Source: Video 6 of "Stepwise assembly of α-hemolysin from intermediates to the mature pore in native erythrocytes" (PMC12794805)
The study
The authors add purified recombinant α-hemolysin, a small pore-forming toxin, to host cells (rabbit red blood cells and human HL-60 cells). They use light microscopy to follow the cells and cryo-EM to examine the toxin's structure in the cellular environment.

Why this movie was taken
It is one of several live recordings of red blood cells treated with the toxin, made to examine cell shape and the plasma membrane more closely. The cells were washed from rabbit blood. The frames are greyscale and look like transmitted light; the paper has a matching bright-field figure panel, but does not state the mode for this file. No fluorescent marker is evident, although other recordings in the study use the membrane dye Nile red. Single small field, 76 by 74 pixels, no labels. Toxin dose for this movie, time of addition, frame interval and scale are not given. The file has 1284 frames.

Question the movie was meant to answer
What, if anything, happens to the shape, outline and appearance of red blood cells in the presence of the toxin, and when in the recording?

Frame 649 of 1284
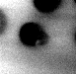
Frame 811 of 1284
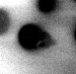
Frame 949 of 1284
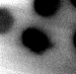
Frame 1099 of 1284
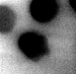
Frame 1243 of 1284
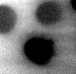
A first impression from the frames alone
The cell that later lyses appears to narrow and then re-expand first, out of step with the central cell. Seen: in the contact sheets the neighbour's visible cap keeps a similar depth at frames 1, 733, 769, 806 and 842, but its chord shrinks from roughly 130-135 display pixels (frames 1, 733) to about 110 (769) and about 95 (806-842). It then widens to about 120-125 (916-1025) and about 140 (1099). Similar cap depth with a shorter chord means a smaller radius, so drift across the field edge alone does not explain it, although the notes attributed its changing visibility to drift. The central cell is near its largest late outline when this neighbour is narrowest (about 806-842), so a field-wide zoom or exposure change does not fit well. Established elsewhere: E. coli haemolysin shrinks red cells through calcium-activated channels before they swell and lyse. Inference: this cell may go through shrinkage, swelling and then lysis, so the central cell's contraction could be an earlier stage of the same path on its own clock. The edge is fuzzy near frame 842, so focus or tilt may add to the narrowing.

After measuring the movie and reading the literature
Red cell "shrinkage" before bursting may be focus
One red blood cell treated with a bacterial toxin looks about a third narrower and then wide again before it pales, but the cell is cropped and its image clipped to black, and an uncropped cell in another movie that visibly blurs and sharpens again gives similar edges, so shrinkage is not shown and a focus effect is the likelier cause.

The test that would decide between shrinkage and focus, an uncropped and unclipped view through depth or a volume marker, cannot be run on these files. The only available stand-in came out mixed.

What is seen: in movie 6 the one dark neighbour above the central cell narrows and recovers before it pales. Its fitted radius falls from 13.8 px at frame 661 to 9.4 px at 820, then returns to 13.6 px at 1021 and 15.1 px at 1081. It is one continuous object. The central cell's edge stays equally sharp during the narrowing, so the whole field was not refocused.

What is untested: whether the cell lost volume. The inner contour contracts by 35% and the outer by 21%, and the edge is only modestly broader; some wide frames are as soft. The core is slightly lighter when narrowest, but earlier sharp frames are too. A fixed sphere with more blur fits as well as a smaller cell.

Movie 4 offers an uncropped comparison. Its upper-left cell blurs and sharpens again: inner radius 11.9 to 7.4 px, half-contrast radius 13.0 to 10.7, outer radius unchanged, edge width doubled. A sharp neighbour stays constant. After grey-scale remapping it matches movie 6 frames 820 and 841 within 0.3 px. Focus loss can therefore accompany most of this appearance. A follow-up test went partly against us, however. The movie 4 cell also darkens at its centre, and blur with about 10% shrinkage fits frame 181 better than blur alone; shrinkage without blur fits worst. Its integrated darkness changes reversibly, so darkness does not report haemoglobin reliably.

Counts speak against a general shrink-swell-lyse path. Of 4 paling or vanishing cells examined in movies 4-6, 2 had an excursion, one with evident blur, and 2 had none comparable. No untreated red-cell movie exists.

The text and figures examined show no single-cell size trace. Shrinkage before swelling is established for E. coli haemolysin in human cells, through calcium-activated channels. The haemolysis buffer listed here is PBS without added calcium, though the imaging buffer is not stated.

I judge a mainly optical cause 55% likely, real shrinkage with or without blur 25%, and tilt 15%. The claim covers one cropped cell only.

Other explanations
1. Real transient shrinkage, alone or with blur, then swelling and lysis (about 25%). For: contraction at all thresholds, overshoot to about 15 px at 1081, smaller-radius fits equally good, the movie 4 cell needing about 10% shrinkage in addition to blur, HlyA precedent. Against: 2 of 4 paling cells lacked it, core did not darken (weak), listed PBS has no added calcium although the imaging buffer is not stated. Shrinkage of the full 32% is less likely than about 10%.

2. Flattened or elongated cell tilting or rolling (about 15%). For: shallow right flank. Against: visible arc stays circular at threshold 50 around the minimum (rms 0.3-0.6 px). The cropped top prevents a test.

3. Field-wide focus, zoom or exposure (about 3%). Against: central cell edge unchanged.

4. Replacement by another cell (about 2%). Against: continuous kymograph.

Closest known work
Nearest opened: PMC3705273. E. coli HlyA shrinks human red cells before swelling and lysis through KCa3.1 and TMEM16A; it also cites greater alpha-toxin lysis of KCa3.1-knockout mouse cells. Same: order shrink, swell, lyse. Differs: toxin, species, population measurements. Left as new if real: the sequence in a single rabbit cell with S. aureus alpha-hemolysin, which these data do not establish.

PMC8778525 (opened): HlyA gives a slight volume dip at 1.5 min, then swelling; impedance on human cells.
PMC5666378 (opened): same toxin and rabbit cells, but haemolysis endpoints; no shrinkage measurement in passages read.
PMC7360839 (not opened, abstract): eryptosis and cell shrinkage in general.

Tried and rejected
Border drift: rejected, fitted radius changes.
Global focus or exposure: rejected, central edge unchanged.
Whole-movie correlation of radius with edge width: -0.14 at grey 20, +0.43 at grey 100; gives no support to a simple blur account.
Blur models for movie 6: cannot separate a smaller from a more blurred cell. First simulation returned nothing and was not used.
Movie 4 cell as a pure-blur stand-in: failed; blur alone is not the best fit. The frame-351 template gave poorer fits and poorly constrained scales, so the 10% figure is approximate.
Core lightening as proof against shrinkage: downgraded.
Grey 90 and 110 circle fits and post-paling fits: unstable, not used.

